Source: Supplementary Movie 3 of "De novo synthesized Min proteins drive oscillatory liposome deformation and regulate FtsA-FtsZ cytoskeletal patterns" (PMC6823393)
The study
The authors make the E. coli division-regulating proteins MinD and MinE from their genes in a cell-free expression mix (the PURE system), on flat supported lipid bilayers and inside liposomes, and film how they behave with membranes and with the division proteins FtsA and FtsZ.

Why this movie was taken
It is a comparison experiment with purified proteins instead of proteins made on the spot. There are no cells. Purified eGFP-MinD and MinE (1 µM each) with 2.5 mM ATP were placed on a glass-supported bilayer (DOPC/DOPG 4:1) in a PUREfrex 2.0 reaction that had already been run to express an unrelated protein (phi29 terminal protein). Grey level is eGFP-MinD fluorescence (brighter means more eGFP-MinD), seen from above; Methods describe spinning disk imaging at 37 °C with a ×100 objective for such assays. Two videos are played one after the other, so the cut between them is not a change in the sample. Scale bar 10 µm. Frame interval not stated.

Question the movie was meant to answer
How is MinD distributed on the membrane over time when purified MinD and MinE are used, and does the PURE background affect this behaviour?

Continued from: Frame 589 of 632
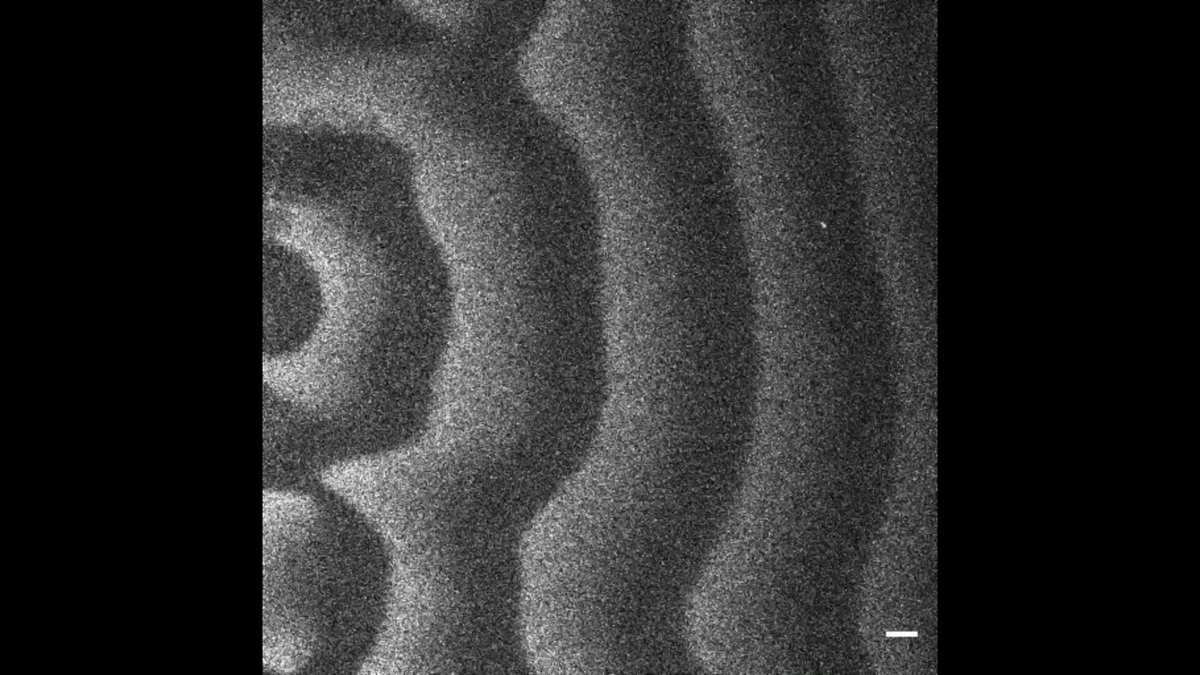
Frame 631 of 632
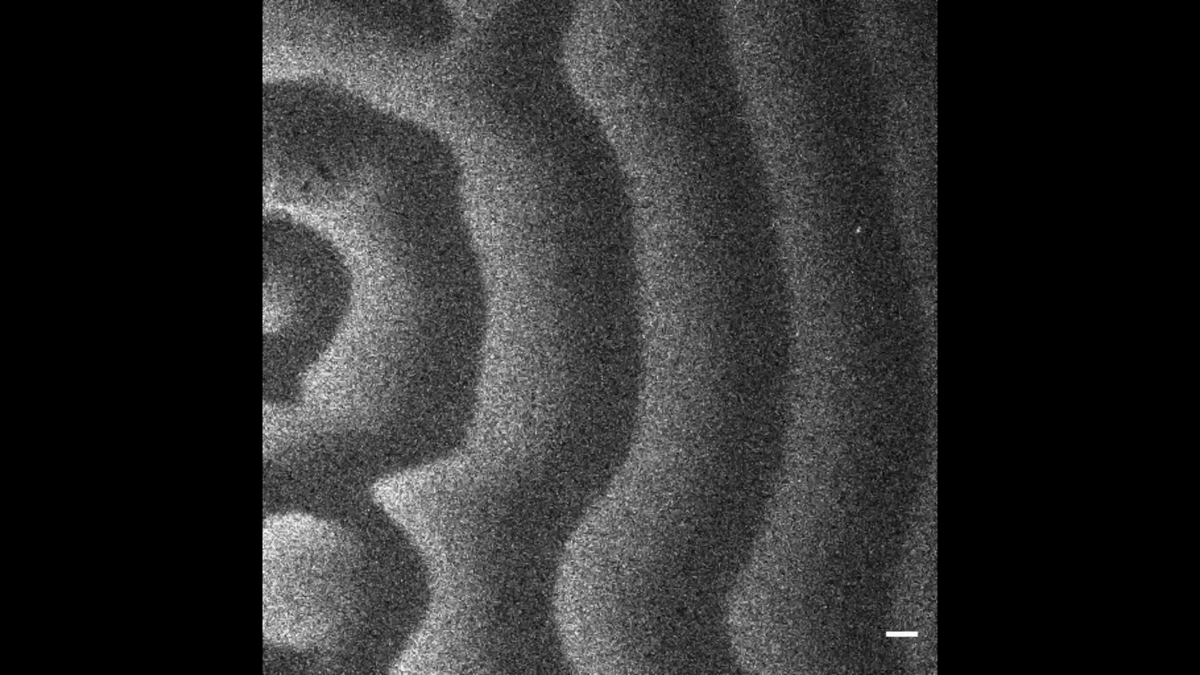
The central source starts yet another cycle. Its hollow widens from about 19 to 28 µm, and on the way MinD begins reloading the middle as a faint patch at the left edge, again where membrane has been empty longest. The older rear borders advance about 12 µm, at nearly the same rate per frame, so the ATP-driven cycle shows no sign of running down.

Release breaks through the lower left of the central ring, but younger MinD just below persists, another sign that time since loading matters. That protection is temporary: the lower patch fills in evenly, yet its upper edge, spared at the last note, now retreats about 7 µm, probably as MinE accumulates there. The wedge between the sources retreats about 17 µm, still outpacing the smooth borders. The layout closely matches the one about 180 frames earlier, when both sources were at this stage, so the sources repeat on a regular beat.

Purified MinD and MinE thus sustain a standing wave in one recording and travelling waves in the other. PURE permits both, but its effect on pattern choice needs a matched buffer control.

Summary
MinD-ATP binds the membrane and recruits more MinD. Unlabelled MinE is inferred to release it by triggering ATP hydrolysis.

In the first recording (images from frame 47 to 315), the proteins form a standing wave: areas fill and empty in turn close to fixed places. MinD loads slowly as haze across whole areas; islands are then cleared two to three times faster, shrinking from their older edges, dimming and vanishing. By 193 the map is largely inverted relative to 47, and by 303 it has swung most of the way back. At the central site, a dense island (47) is gone by 119, reloads from about 140 (intermediate at 169), and is dense and isolated again by 293. Each hole stays bare for a while and then refills almost all at once, although its rim was cleared well before its middle.

In the second recording (from frame 363), the proteins form nested travelling bands about 50 µm apart, spreading from centres at the left edge. Each has a diffuse leading side and an abrupt rear. Outer rears advance about 64 µm between 405 and 631 at a steady rate, and waves from neighbouring sources merge rather than cross. The pattern repeats about every 175–180 frames, and cycling is still sustained at the end.

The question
The movie answers the question partly. It shows clearly that purified MinD is distributed unevenly and dynamically in the PURE background: as a standing wave of alternating patches (47, 193, 303) in one recording and outward-travelling waves (405, 631) in the other. PURE therefore does not prevent attachment, release or long-range coordination.

Whether PURE changes spacing, speed or pattern type is not answered. There is no matched run in plain buffer, the frame interval is not stated, and why the two recordings differ is unknown. Other work ties the choice between standing and travelling waves to the balance of MinD binding and release (PMC9177070) and finds standing waves on flat membranes when MinD binds membrane more strongly (PMC8155659). This movie alone cannot compare purified with expressed proteins, although another movie of the study shows expressed proteins in both modes, travelling at 3 h and standing at 4 h. MinE's location is never seen.

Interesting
1. The first recording is a standing wave caught for just under one cycle. The map's correlation with frame 47 falls to about −0.5 near 193 and recovers to about +0.6 at 303, which extrapolates to a period of roughly 290–300 frames. Confidence in the in-place alternation is high, in the exact period moderate, because no full cycle is recorded. Longer films would test it.

2. Holes refill as blocks. In three holes, clearing swept from rim to middle over about 28–40 frames, but refilling began everywhere within about 10–12. A purely local MinE timer predicts equal spreads, so coupling through the solution probably helps set the start. Confidence in the observation is high, in the cause low. Labelled MinE and a flowing or shallower bulk would test it.

3. Release favours older MinD. The old ring's right arm is cleared while the adjoining younger patch survives even after reaching the same density (265–293), and a similar seam appears at 589. MinE may need time to accumulate. The observation is strong, the cause only moderately supported. Two-colour imaging with labelled MinE and MinE membrane-binding mutants would test it.

4. A bright speck travels with its MinD-poor trough, about 60 µm between 405 and 627, pausing once and then regaining its place 24–30 µm ahead of the following wave's rear, while membrane defects stay fixed. A bright speck in the standing-wave recording stays put, and one in the study's expressed-protein travelling waves also moves with them. Min waves are known to carry membrane-anchored molecules (PMC6158289). Confidence in co-movement is high, in transport by the waves moderate, because the speck's identity is unknown. Inert labelled particles and ATP depletion would test it.

